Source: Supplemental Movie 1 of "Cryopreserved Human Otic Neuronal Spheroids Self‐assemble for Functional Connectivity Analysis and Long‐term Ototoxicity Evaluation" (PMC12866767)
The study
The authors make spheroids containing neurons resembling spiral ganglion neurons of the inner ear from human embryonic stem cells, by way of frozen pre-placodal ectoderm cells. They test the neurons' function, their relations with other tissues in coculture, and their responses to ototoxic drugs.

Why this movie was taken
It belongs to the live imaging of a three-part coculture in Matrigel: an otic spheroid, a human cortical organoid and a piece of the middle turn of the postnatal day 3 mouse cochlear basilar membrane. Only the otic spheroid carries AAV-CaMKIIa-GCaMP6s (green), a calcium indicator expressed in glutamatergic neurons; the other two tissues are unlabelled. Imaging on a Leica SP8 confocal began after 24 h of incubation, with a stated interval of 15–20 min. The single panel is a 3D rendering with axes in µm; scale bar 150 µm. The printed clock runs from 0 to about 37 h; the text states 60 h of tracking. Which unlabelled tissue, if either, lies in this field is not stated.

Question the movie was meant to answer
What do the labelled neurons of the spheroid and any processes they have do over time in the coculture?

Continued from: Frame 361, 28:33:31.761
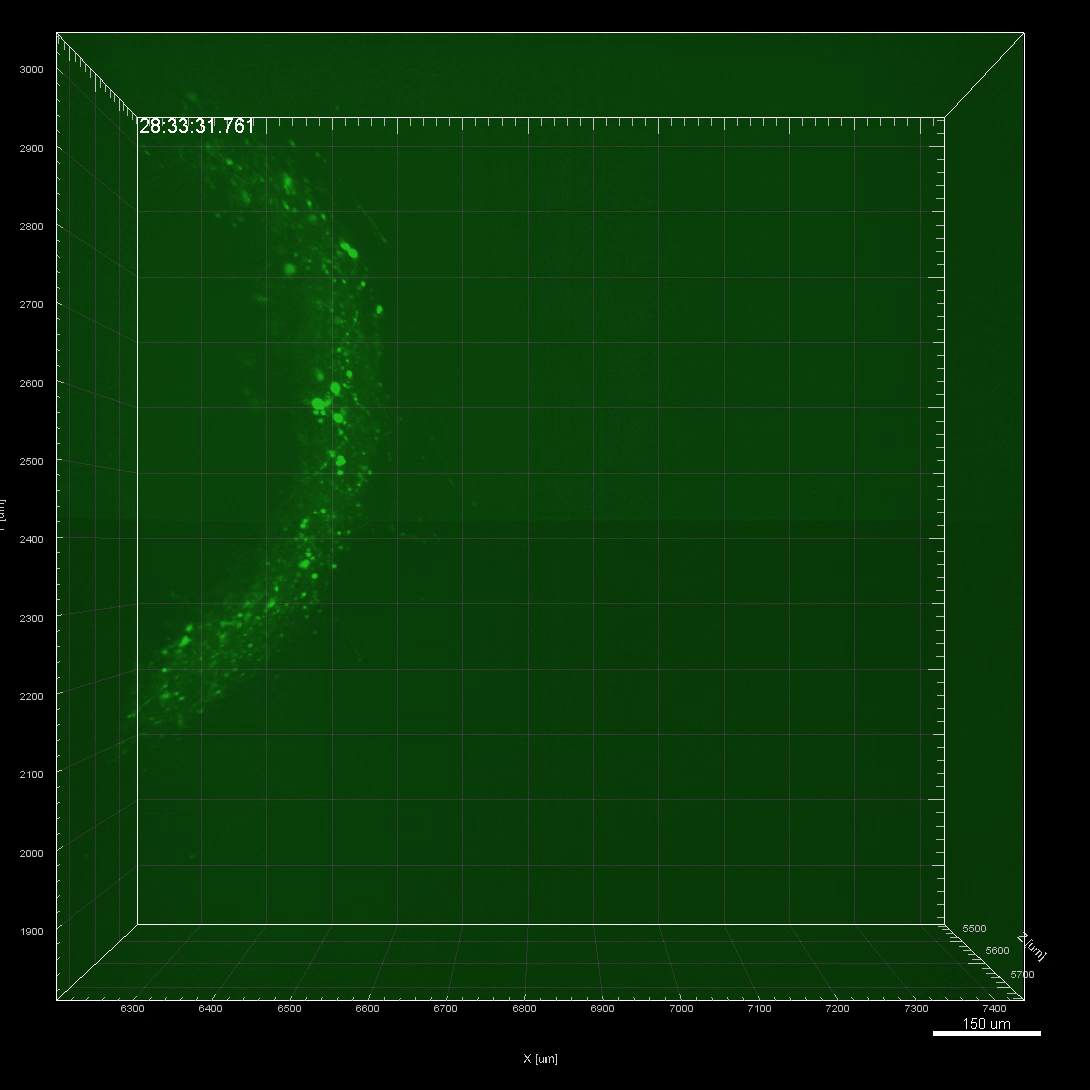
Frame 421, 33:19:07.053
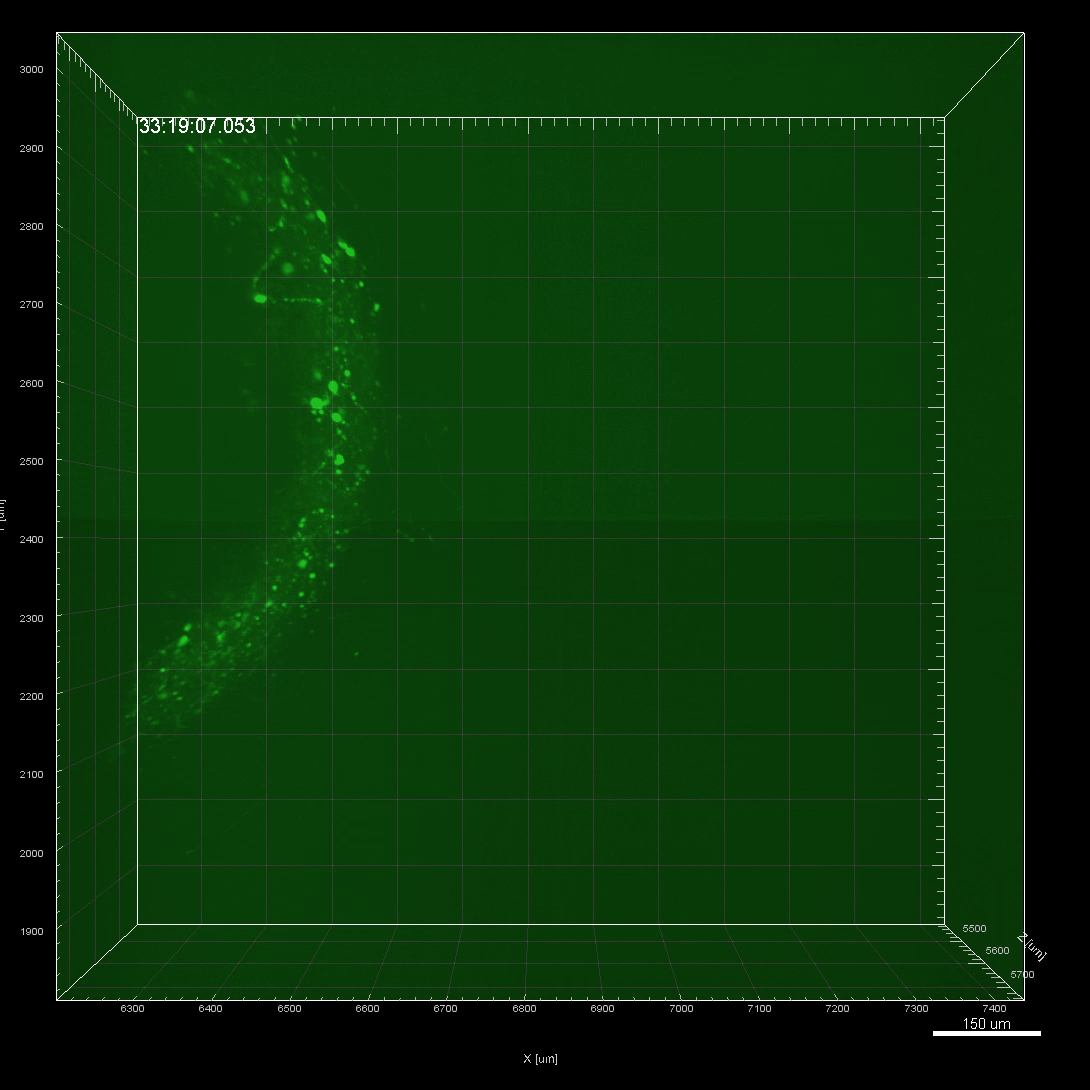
A neuron deeper in the spheroid has probably entered high calcium, revealing bipolar-like processes, soon after a long neurite elsewhere collapses. The interior neuron brightens in two successive samples between about 33:00 and 33:19, with one beaded process running about 80 µm toward the margin and another curving away along the interior. Growth cones could hardly build this so fast, so calcium probably rose in existing, dimly labelled neurites. Two poles fit a spiral ganglion neuron's form but do not establish its identity. Two neurons near the upper margin brighten earlier, at about 31:45, one of them at the site of the earlier brief flashes, and stay bright.

The straight upper neurite holds until about 30 h, then its bright part shortens toward its origin by nearly 60 µm in two hours, leaving little more than one spot by 33:19. The orderly backward movement of the tip suggests retraction, although a faint beaded strand remains along part of the course, so loss of calcium or degeneration may contribute.

Neurites outside the middle margin do not all share this fate. The long outer strand stays continuous to the end of the interval and for a time shows what looks like a side branch 25–35 µm long. The outward process below it becomes increasingly beaded, and the lower marginal neurite is reduced to its bright tip. Different neurites are growing, beading and withdrawing side by side, so a single focus shift is an unlikely cause. The older bright groups hardly change.

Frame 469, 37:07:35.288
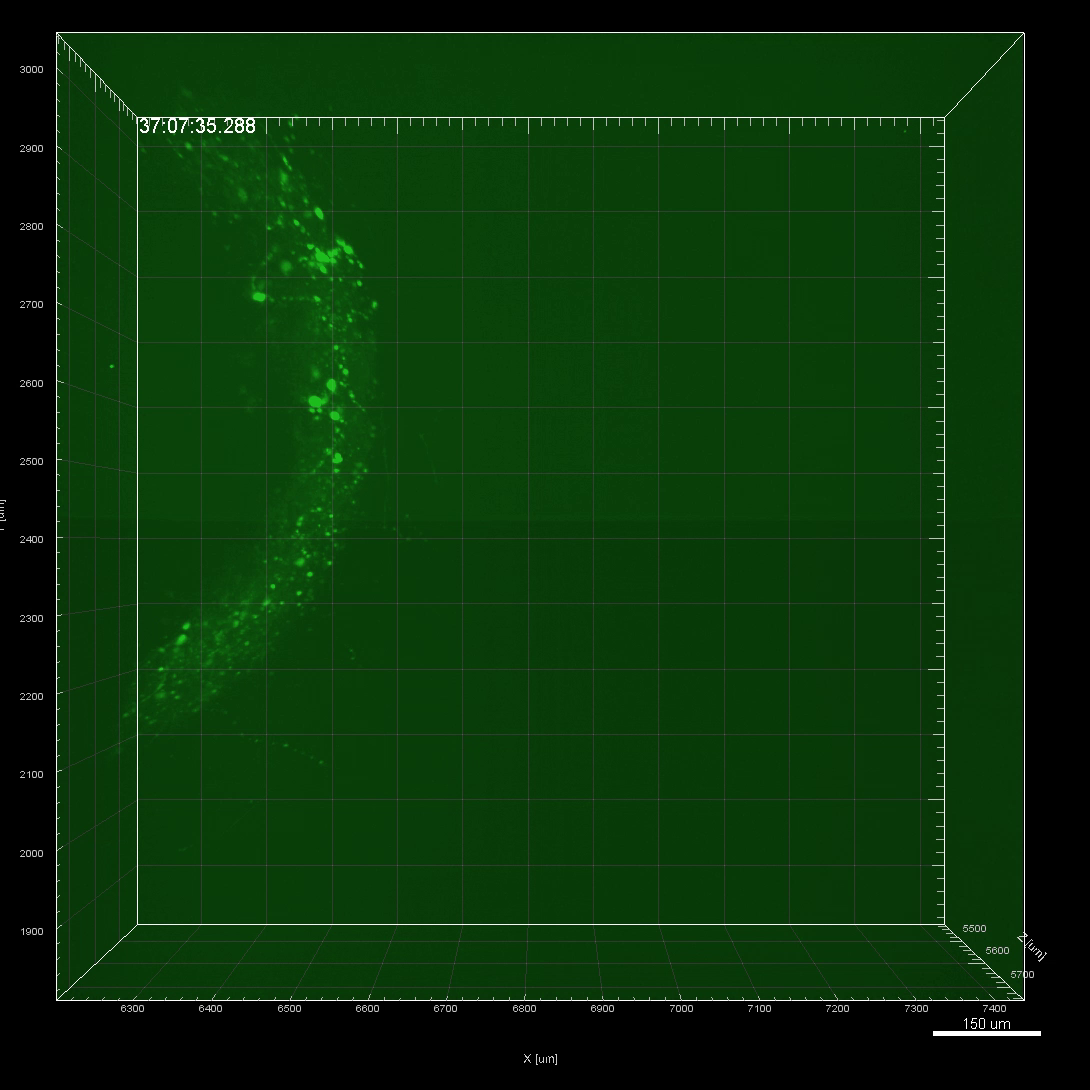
Another group of neurons near the spheroid's upper margin has probably entered sustained high calcium, and soon a long neurite in the gel lights up and turns to beads. Between about 34:16 and 34:31 a cluster about 70 µm across brightens in two successive samples, with short, thick processes, and it remains bright for at least two and a half hours. This is the site that flashed briefly and recovered near 2:47 and 16:30, so its calcium may now be failing to return to baseline; movement into view is an unlikely explanation. The bipolar-like interior neuron keeps its bright cell body while its processes dim and break into dots, perhaps as calcium falls there or the neurites degenerate.

Beyond the lower margin, a bright tip appears in the gel at about 35:30. By 36:15 a continuous neurite about 190 µm long links it back to the spheroid, and by 37:07 that neurite is a row of beads. It must already have been there, too dim to see. A calcium rise followed by swellings and then fragmentation is the order seen in injured sensory axons [PMC8612704], so degeneration is probable, although complete fragmentation is not shown.

The outer strand beside the middle margin fades around 34:30, then reappears shorter, its tip drawn back by about 45 µm. Most cell bodies hold position, and no labelled neurite visibly contacts a partner tissue.

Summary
Human stem-cell-derived neurons in the spheroid report shape and calcium through GCaMP6s; Matrigel offers growth cones a substrate. Labelled cells form a curved band, probably the spheroid's margin, with one very bright group whose processes become beaded by 4:31. Neurites cross the margin from the first hour. They grow most from about 11 to 19 h: one growth cone follows the spheroid surface for roughly 90 µm, and another, about 100 µm outside the band, covers 60 µm in two hours. Most then pause. Late on, the straight upper neurite retracts nearly 60 µm between 30 and 32 h, the outer strand shortens, and a 190 µm neurite that lights up by 36:15 is beaded by 37:07. Meanwhile more neurons brighten within one or two 15-min samples: at 2:28, 9:17–9:31, 11:16–11:30, 21:35–21:50, about 31:45, 33:00–33:19 and 34:16–34:31. Several stay bright, some fade, and a few sites flash briefly first. The margin moves inward by up to about 28 µm over the movie but the first bright group by only about 13 µm, so slow compaction probably adds to any drift. This is only a few µm per five hours, too little to explain the larger neurite movements.

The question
Partly answered. The labelled cell bodies largely stay in the spheroid, but their neurites grow, pause, branch and withdraw in and along the gel at up to about 30 µm per hour (compare 11:00, 18:00 and 19:02, then 30:00 and 32:00). At least one long neurite traces back to the margin (36:15); the outer strand does not, so its cell of origin is unknown. The movie does not show whether any reach the cochlear piece or cortical organoid, since neither can be identified. Sampling is too slow to read firing. The image changes every 15 clock minutes, in line with the stated interval, so the rates are usable; this movie probably covers only about 38 h of the stated 60 h. The paper's second movie runs for 60 h at 15 min and also shows rows of beads in the gel beside a labelled margin.

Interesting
1. Some neurons flash or flicker before becoming persistently bright: the upper-margin site lights at 2:47 and 16:30, recovers, then stays bright from about 34:30. This could mean that calcium clearance gradually fails, or that a recurrently active cell ends in overload. I am confident that brightness recovers twice, less of the cause. Test with a calcium-insensitive red protein in the same cells, faster imaging, a death dye, and glutamate-receptor or gap-junction blockers.

2. The first group becomes beaded by 4:31, yet its bodies remain bright to 37:07. Beading may be survivable injury rather than the start of rapid death. Persistence is clear; viability is unproven, and display saturation hides partial changes in calcium. Test with membrane-integrity and caspase reporters, plus mitochondrial and microtubule imaging.

3. A neurite in the gel lights up along 190 µm and is beaded about an hour later, while others retract without brightening in this way. Neurites may be lost by two routes, calcium-linked fragmentation and orderly withdrawal. The sequence is clear in one neurite, so confidence in a general rule is low. Test by imaging more neurites every minute with calcium and membrane reporters, with and without extracellular calcium chelation or SARM1 inhibition, and in spheroid-only controls.

